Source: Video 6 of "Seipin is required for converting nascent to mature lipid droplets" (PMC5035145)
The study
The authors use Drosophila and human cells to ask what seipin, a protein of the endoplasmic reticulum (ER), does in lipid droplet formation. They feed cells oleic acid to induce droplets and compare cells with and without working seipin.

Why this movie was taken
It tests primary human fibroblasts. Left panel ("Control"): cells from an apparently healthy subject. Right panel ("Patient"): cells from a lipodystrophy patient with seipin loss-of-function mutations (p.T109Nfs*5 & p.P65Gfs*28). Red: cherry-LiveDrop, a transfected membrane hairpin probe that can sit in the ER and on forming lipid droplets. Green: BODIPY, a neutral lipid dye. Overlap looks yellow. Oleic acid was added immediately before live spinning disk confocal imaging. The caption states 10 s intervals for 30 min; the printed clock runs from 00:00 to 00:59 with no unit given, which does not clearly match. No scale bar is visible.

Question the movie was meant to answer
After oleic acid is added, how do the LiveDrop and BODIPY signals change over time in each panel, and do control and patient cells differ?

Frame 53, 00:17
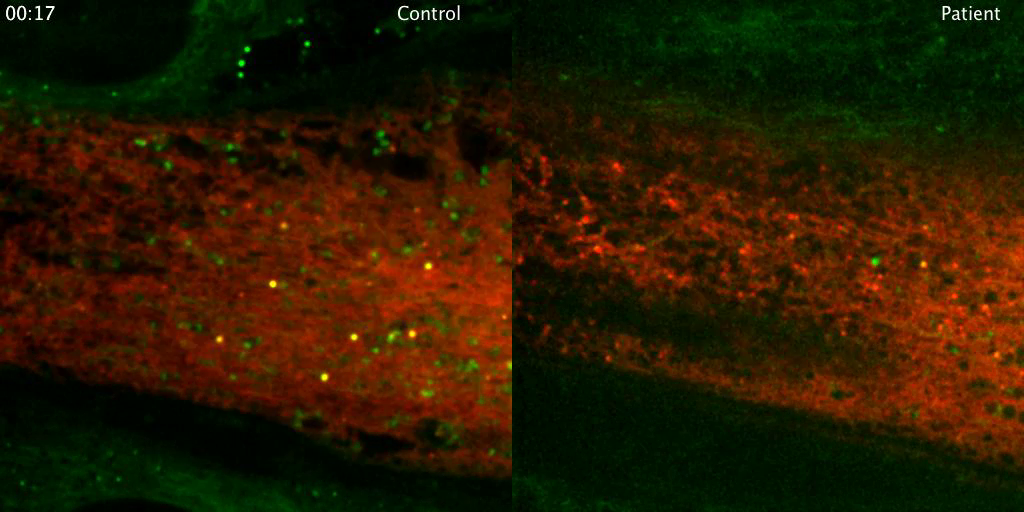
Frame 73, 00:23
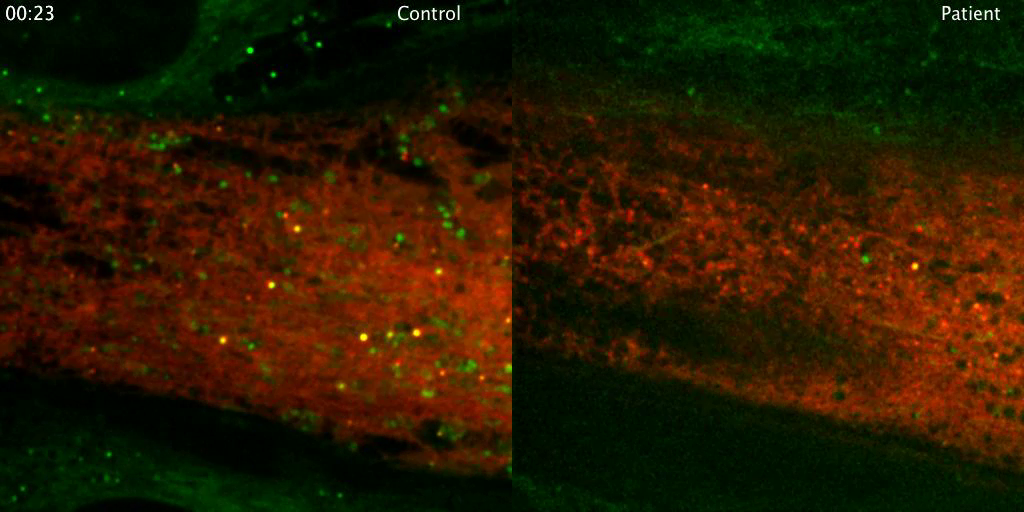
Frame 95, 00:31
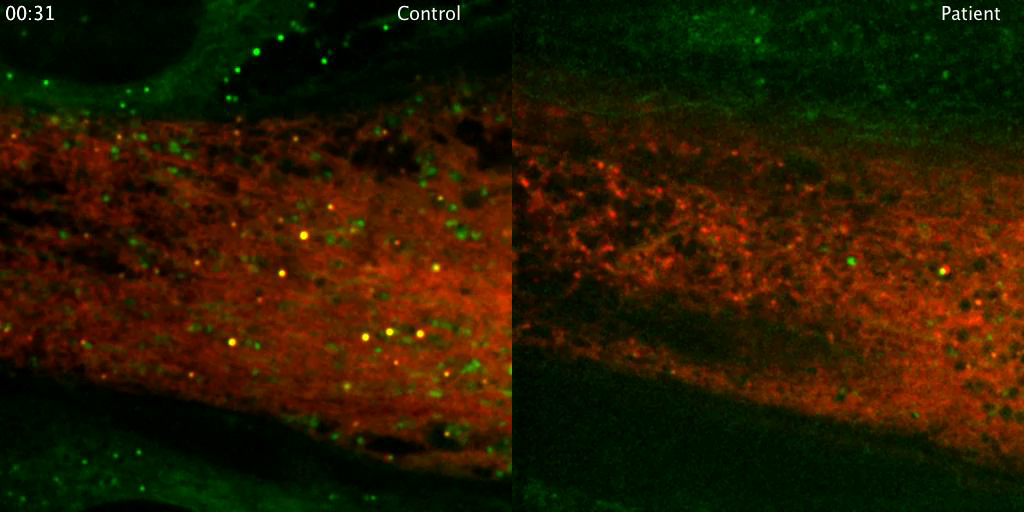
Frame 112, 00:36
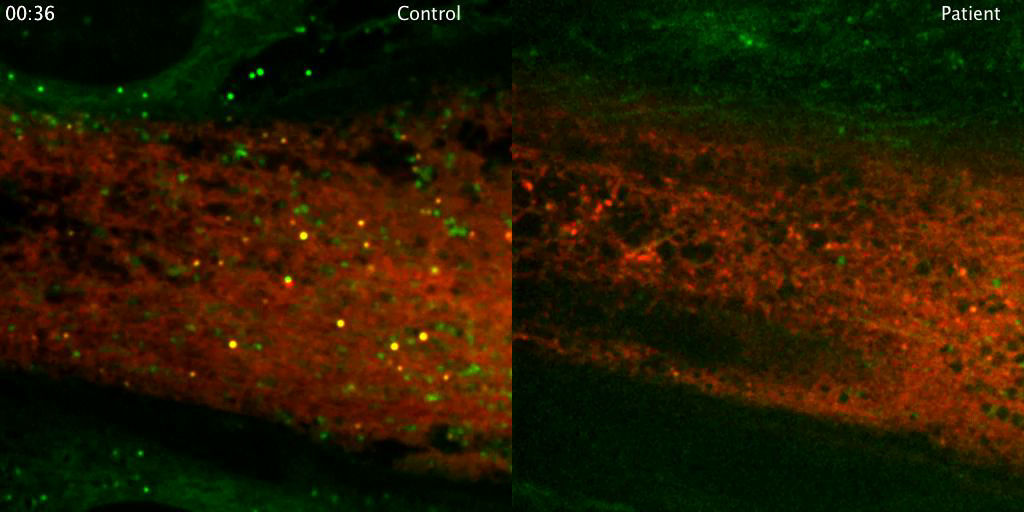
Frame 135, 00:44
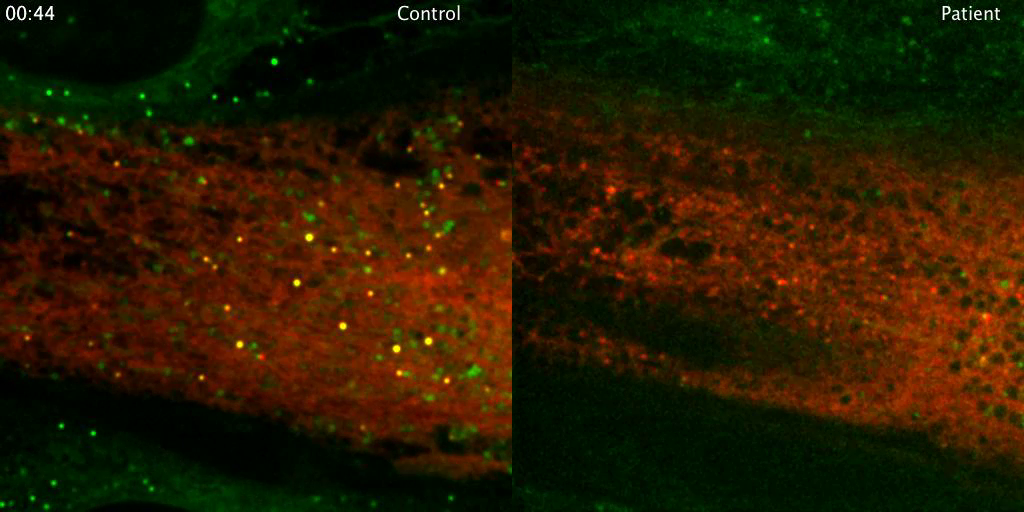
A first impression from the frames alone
Round, similar-sized, BODIPY-poor bodies accumulate in the patient ER. Frames: a few round gaps are present at the start. From about 00:16-00:20 they multiply, and by 00:44-00:59 they form a crowded, fairly uniform field that excludes LiveDrop and lacks a BODIPY core. The dense control ER shows small dark dots but no comparable field. Inference: oleate that cannot be packed into droplets might drive mitochondrial rounding, endolysosomal swelling or ER-bounded vacuoles. The background does not mention this. Many gaps persist over several images, but focus drift could have brought an existing layer into view.

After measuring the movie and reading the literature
Dark round gaps crowd one patient cell's ER
In 1 of 1 seipin-deficient fibroblast filmed, round gaps that exclude the ER probe and on average hold little lipid dye became more numerous at one end of the dense ER over about 30 minutes after oleic acid, but part of the crowd may have drifted into view, and neither the identity of the gaps nor a link to seipin loss was tested.

First, what is missing. The link to seipin loss, or to oleate that cannot be stored, needs several cells, a vehicle control, a z-stack and organelle markers; none exists here. A count corrected for sideways flow was tried and returned nothing, so how much of the rise is material drifting into view is unknown.

What is seen, in 1 of 1 patient cell: toward the right end, the dense LiveDrop-labelled ER starts with a few round gaps and many streaky ones, and ends with a crowd of round gaps of similar size. Gated for roundness, the count rises from 4.7 to 12.8 between the first and last fifth of the movie. Two dense control regions (3.2 to 4.2; 3.3 to 1.4) and the middle of the same patient cell (3.2 to 3.0) show no comparable rise. A disc template agrees in direction.

Several measurements go the other way. Counters that ignore roundness show a modest rise or none. Gaps also became less elongated in the control's right region, so rounding alone is not special to the patient. The last two sampled counts drop back to 9 and 10. Of 15 late gaps traced back, 7 were already there at frame 5, and at least 3 became shallower.

On average the gaps keep roughly half the surrounding BODIPY, much like LiveDrop, but a few are brighter than their surround. That argues against ordinary neutral-lipid droplets for most of them.

A gross focus change is unlikely, since two early gaps keep their depth and width to the end. They also move about 14 pixels left, so inflow is real. One gap clearly condenses in place from a comma shape.

The gaps may be mitochondria rounding, from oleate, illumination or poor health, or swollen endolysosomes; this is inference. Long BODIPY-bright filaments persist at frame 171, but their identity is open. The paper's EM shows pale round bodies of about the inferred size in patient fibroblasts, yet the authors' nascent droplets carry LiveDrop and these gaps exclude it.

The passages read do not discuss the gaps, and Fig. 3B shows no obvious crowd in another cell from this patient. By eye, 0 of 2 other movies show it. A limited search found no matching report. What is left as new is a description of one cell; the mechanism is speculation.

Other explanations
Swollen endosomes or lysosomes (about 25%). For: round bodies dark in ER probe and lipid dye alike. Against: no marker; no continued growth, width is steady.
Inflow or slow change of plane exposing an existing crowd as the main cause (about 25%). For: the two older gaps move 14 px left, 7 of 15 traced gaps were already there at frame 5, 3 of them at the right edge; the shadow region darkens relative to dense ER and the cell drifts about 10 px down. Against: steady depth and width of the two older gaps; one body rounding in place. The deciding test gave no output.
BODIPY-poor lipid droplets, the paper's nascent droplets (about 8%). For: patient-fibroblast EM shows clustered pale round bodies of roughly the inferred size. Against: the authors' nascent droplets carry LiveDrop; these gaps exclude it.
Peroxisomes, ER-bounded vacuoles or other (about 7%). No evidence either way.

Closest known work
PMC5035145 (source; opened, passages and figures): nearest. Same cells and oleate; EM shows more small pale round bodies in patient fibroblasts, called nascent droplets and identified with LiveDrop-positive puncta, the opposite of the gaps here. Left as new: only the description of LiveDrop-excluding, BODIPY-poor round gaps rising in one patient cell.
PMC9935593 (opened, passages): review linking seipin to ER-mitochondria contacts, calcium and mitochondrial function; makes a mitochondrial response plausible, no such time course in the passages read.
PMC13534470 (opened, passages): seipin loss alters ER-mitochondria-droplet contacts in adipocytes; no round ER-excluding bodies in the passages read.
PMC8161535 (not opened; abstract opening in search): mitochondria are vulnerable to photodamage in imaging.

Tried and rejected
DoG and Hessian dark-blob counts mostly counted ER mesh holes and separated the cells poorly; roundness-gated segmentation and a disc template followed, chosen after seeing the images. BODIPY puncta nearer to gaps than chance: not supported. Gross focus jump or repeated frames: not supported. Flow-corrected window and threshold sweep: no output. Filaments as a mitochondrial landmark: inconclusive, LiveDrop not depleted along them. Searches for oleate-driven vacuoles and for seipin with lysosomes or mitochondria gave no matching report; a limited search of titles and abstracts.

